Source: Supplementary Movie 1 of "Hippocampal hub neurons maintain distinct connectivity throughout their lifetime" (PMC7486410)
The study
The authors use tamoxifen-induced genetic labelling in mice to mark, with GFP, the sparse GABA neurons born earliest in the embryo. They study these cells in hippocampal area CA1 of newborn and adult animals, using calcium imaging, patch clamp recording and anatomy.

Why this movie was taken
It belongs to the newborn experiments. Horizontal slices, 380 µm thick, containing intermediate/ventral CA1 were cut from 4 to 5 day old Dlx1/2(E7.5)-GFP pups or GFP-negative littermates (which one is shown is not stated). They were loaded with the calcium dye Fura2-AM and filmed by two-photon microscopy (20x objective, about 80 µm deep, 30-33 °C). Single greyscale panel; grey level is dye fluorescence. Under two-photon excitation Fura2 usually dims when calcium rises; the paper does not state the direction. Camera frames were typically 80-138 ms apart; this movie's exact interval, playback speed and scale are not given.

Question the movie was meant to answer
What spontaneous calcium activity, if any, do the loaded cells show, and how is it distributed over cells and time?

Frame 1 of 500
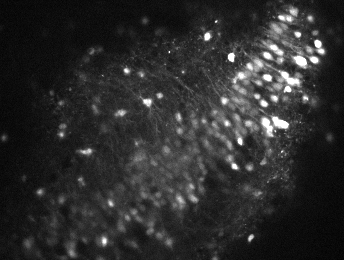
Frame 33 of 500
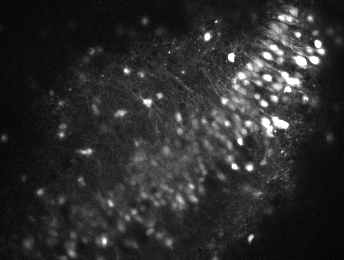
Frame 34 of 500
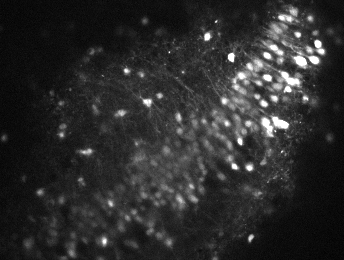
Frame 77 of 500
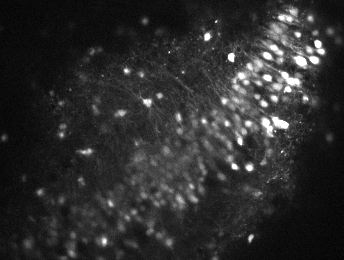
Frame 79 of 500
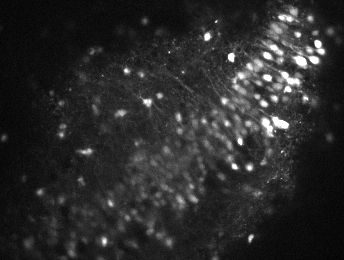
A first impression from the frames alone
One neuron turns every brief network event into seconds of persistent, apparently rhythmic activity. Frames: this soma falls about one to two frames after each of eight band-wide falls, then stays low for about 18 to 46 frames, while band somata regain half their loss in 10 to 15. It is also low at the start, apparently after a pre-movie event. While low it shows small sharp dips every 2 to 6 frames, and the bright soma touching it does not share this course. Inference: a brief synaptic drive switches it into sustained bursting, as a plateau current or recurrent excitation could. The notes describe the behaviour but leave the cell unidentified. A late-joining, long-firing cell at the deep edge could be an oriens interneuron or a deep pyramidal cell, and only the first would feed prolonged GABA back to the band.

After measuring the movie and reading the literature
One newborn neuron stays active after network bursts
In one slice of newborn mouse hippocampus, a single cell at the deep edge of the pyramidal layer followed all eight large network bursts slightly late and then kept producing separate calcium pulses, probably a few per second, for seconds after most neighbours had begun to recover; what cell it is and why it does so are untested.

What electrical event and which cell type lie behind this signal cannot be tested from the movie: that needs a cell-attached recording and a fill. What can be seen concerns one cell in one slice.

When a large synchronous burst sweeps the newborn CA1 pyramidal layer, most cells show one calcium rise (a Fura2 fall) and then recover. One round soma at the deep edge follows 8 of 8 large bursts, half-falling 1.2-2.1 frames after the median responder. It stays dim for 16-44 frames where the phase is complete, against a median half-recovery of 7 frames in responding cells. By the half-recovery measure 7 of 8 responses are long; the event at 382 is not exceptional. One small band dip near frame 317 did not recruit it.

The dim phase is a train of abrupt falls, each followed by a ramp. These ramps are nearly as steep as the final recovery (5.4-6.9 against 6.2-7.5 levels per frame), though the final recovery is slightly faster in 6 of 7 plateaus. Slow dye recovery therefore cannot hold the cell dim; fresh calcium pulses do. A small continuous influx is still possible. Unsaturated pixels show the same course (r=0.99), comparison bright cells do not, and the soma hardly moves. Typical spacing is 3-4 frames and lengthens in 5 of 5 testable plateaus (p=0.06). With the paper's usual frame time this would be roughly 2-4 pulses per second for 1-6 s; that conversion, and calling the pulses spikes or bursts, is inference.

Pixels that step with the soma trace two processes towards oriens. Towards the pyramidal layer there is only a streak at the noise limit. An oriens interneuron is mildly favoured; a deep pyramidal cell with its apical dendrite out of plane is not excluded. Since GFP cells did not load with Fura2, it is probably not one of the paper's hub cells.

The long response is not unique: 7 of 78 recruited ROIs, the target included, stay low long in at least half of their events. One, at (330,31), has a dendrite-like process crossing the layer. Clear large steps, however, were found in the target alone; for the others slow recovery is not excluded. I therefore claim sustained firing for one cell only.

The examined source text, Fig. 2 and Supplementary Figs 1-2 do not describe this. Seconds-long after-firing is known in OLM cells under receptor activation, and barrage firing in interneurons of mice aged 18 days or more. What remains new is its spontaneous occurrence after network bursts in one newborn cell.

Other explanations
1) One burst plus slow dye recovery: about 2% for the target (steps plus near-equal slopes). For the other long-low cells it is NOT excluded, since most show no clear steps.
2) Noise, saturation, motion, flicker: about 1%.
3) Large steps as an alias of much faster firing: about 5%; frames of free clearance follow each step. Each step may hold several spikes.
4) Ongoing synaptic drive from a small, possibly unloaded or out-of-plane ensemble, instead of an intrinsic property: about 35%, open. No other soma steps clearly with the target; strong hits lie on its own processes.
5) Damaged or dye-stressed cell: about 10%, open; it recovers after most events and its bright level does not fall.
6) Deep pyramidal cell: about 40%. In favour: (330,31) also has long low phases and a dendrite-like process across the band that follows them (r 0.83-0.84).

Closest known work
Nearest: PMC6861217 (passages opened). Same: OLM interneurons can keep spiking for several seconds after a stimulus. Differs: evoked spike trains with mGluR/mAChR activation, identified cells. Left as new: spontaneous occurrence after 8 of 8 network bursts in one unidentified P4-5 cell.
PMC3952511 (passages opened): barrage firing in neurogliaform and fast-spiking cells; slices from 18-25-day mice (also 40-45), hundreds of spikes to induce, lasts tens of seconds.
PMC6194108 (passages opened): CA1 NPY interneurons near the radiatum/lacunosum border; about 600 evoked spikes, about 33 s.
PMC3240177 (opened): hippocampal interneurons, hundreds of spikes over minutes.
PMC5487389 (passages opened): neonatal CA3 pyramidal cells show after-hyperpolarisation after GDPs, the opposite of sustained firing.
PMC9762703 (passages opened): first-week CA1 pyramidal cells do not sustain persistent activity in vivo.
Searches reach only open papers by title and abstract; subscription papers on newborn hippocampal interneurons could not be checked.

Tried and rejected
Rejected: saturation, drift, duplicate frames, flicker, slow dye recovery for the target.
Against my reading: final recovery slightly faster than between-dip ramps (6 of 7, p=0.03); the event at 382 gave only an ordinary-to-long response (12 frames); dip autocorrelation shows no strong repeating peak, so 'rhythmic' means fairly regular (CV 0.29), not a clock; lengthening p=0.06; 6 of 78 other ROIs also stay low long; the upper-left streak could be an apical dendrite.
No result: duration against band-event size (rho 0.36, p 0.43) or target fall (rho 0.61, p 0.15), n=7. No correlation with the sawtooth of (71,254): r -0.08 to 0.11. A skewness search did not recover the target among its top hits, so it cannot show absence of other stepping cells. The possible dendrite of (71,254) is confounded by bleaching and local background.
My earlier version named a paper number from memory that I had not opened; it is withdrawn.

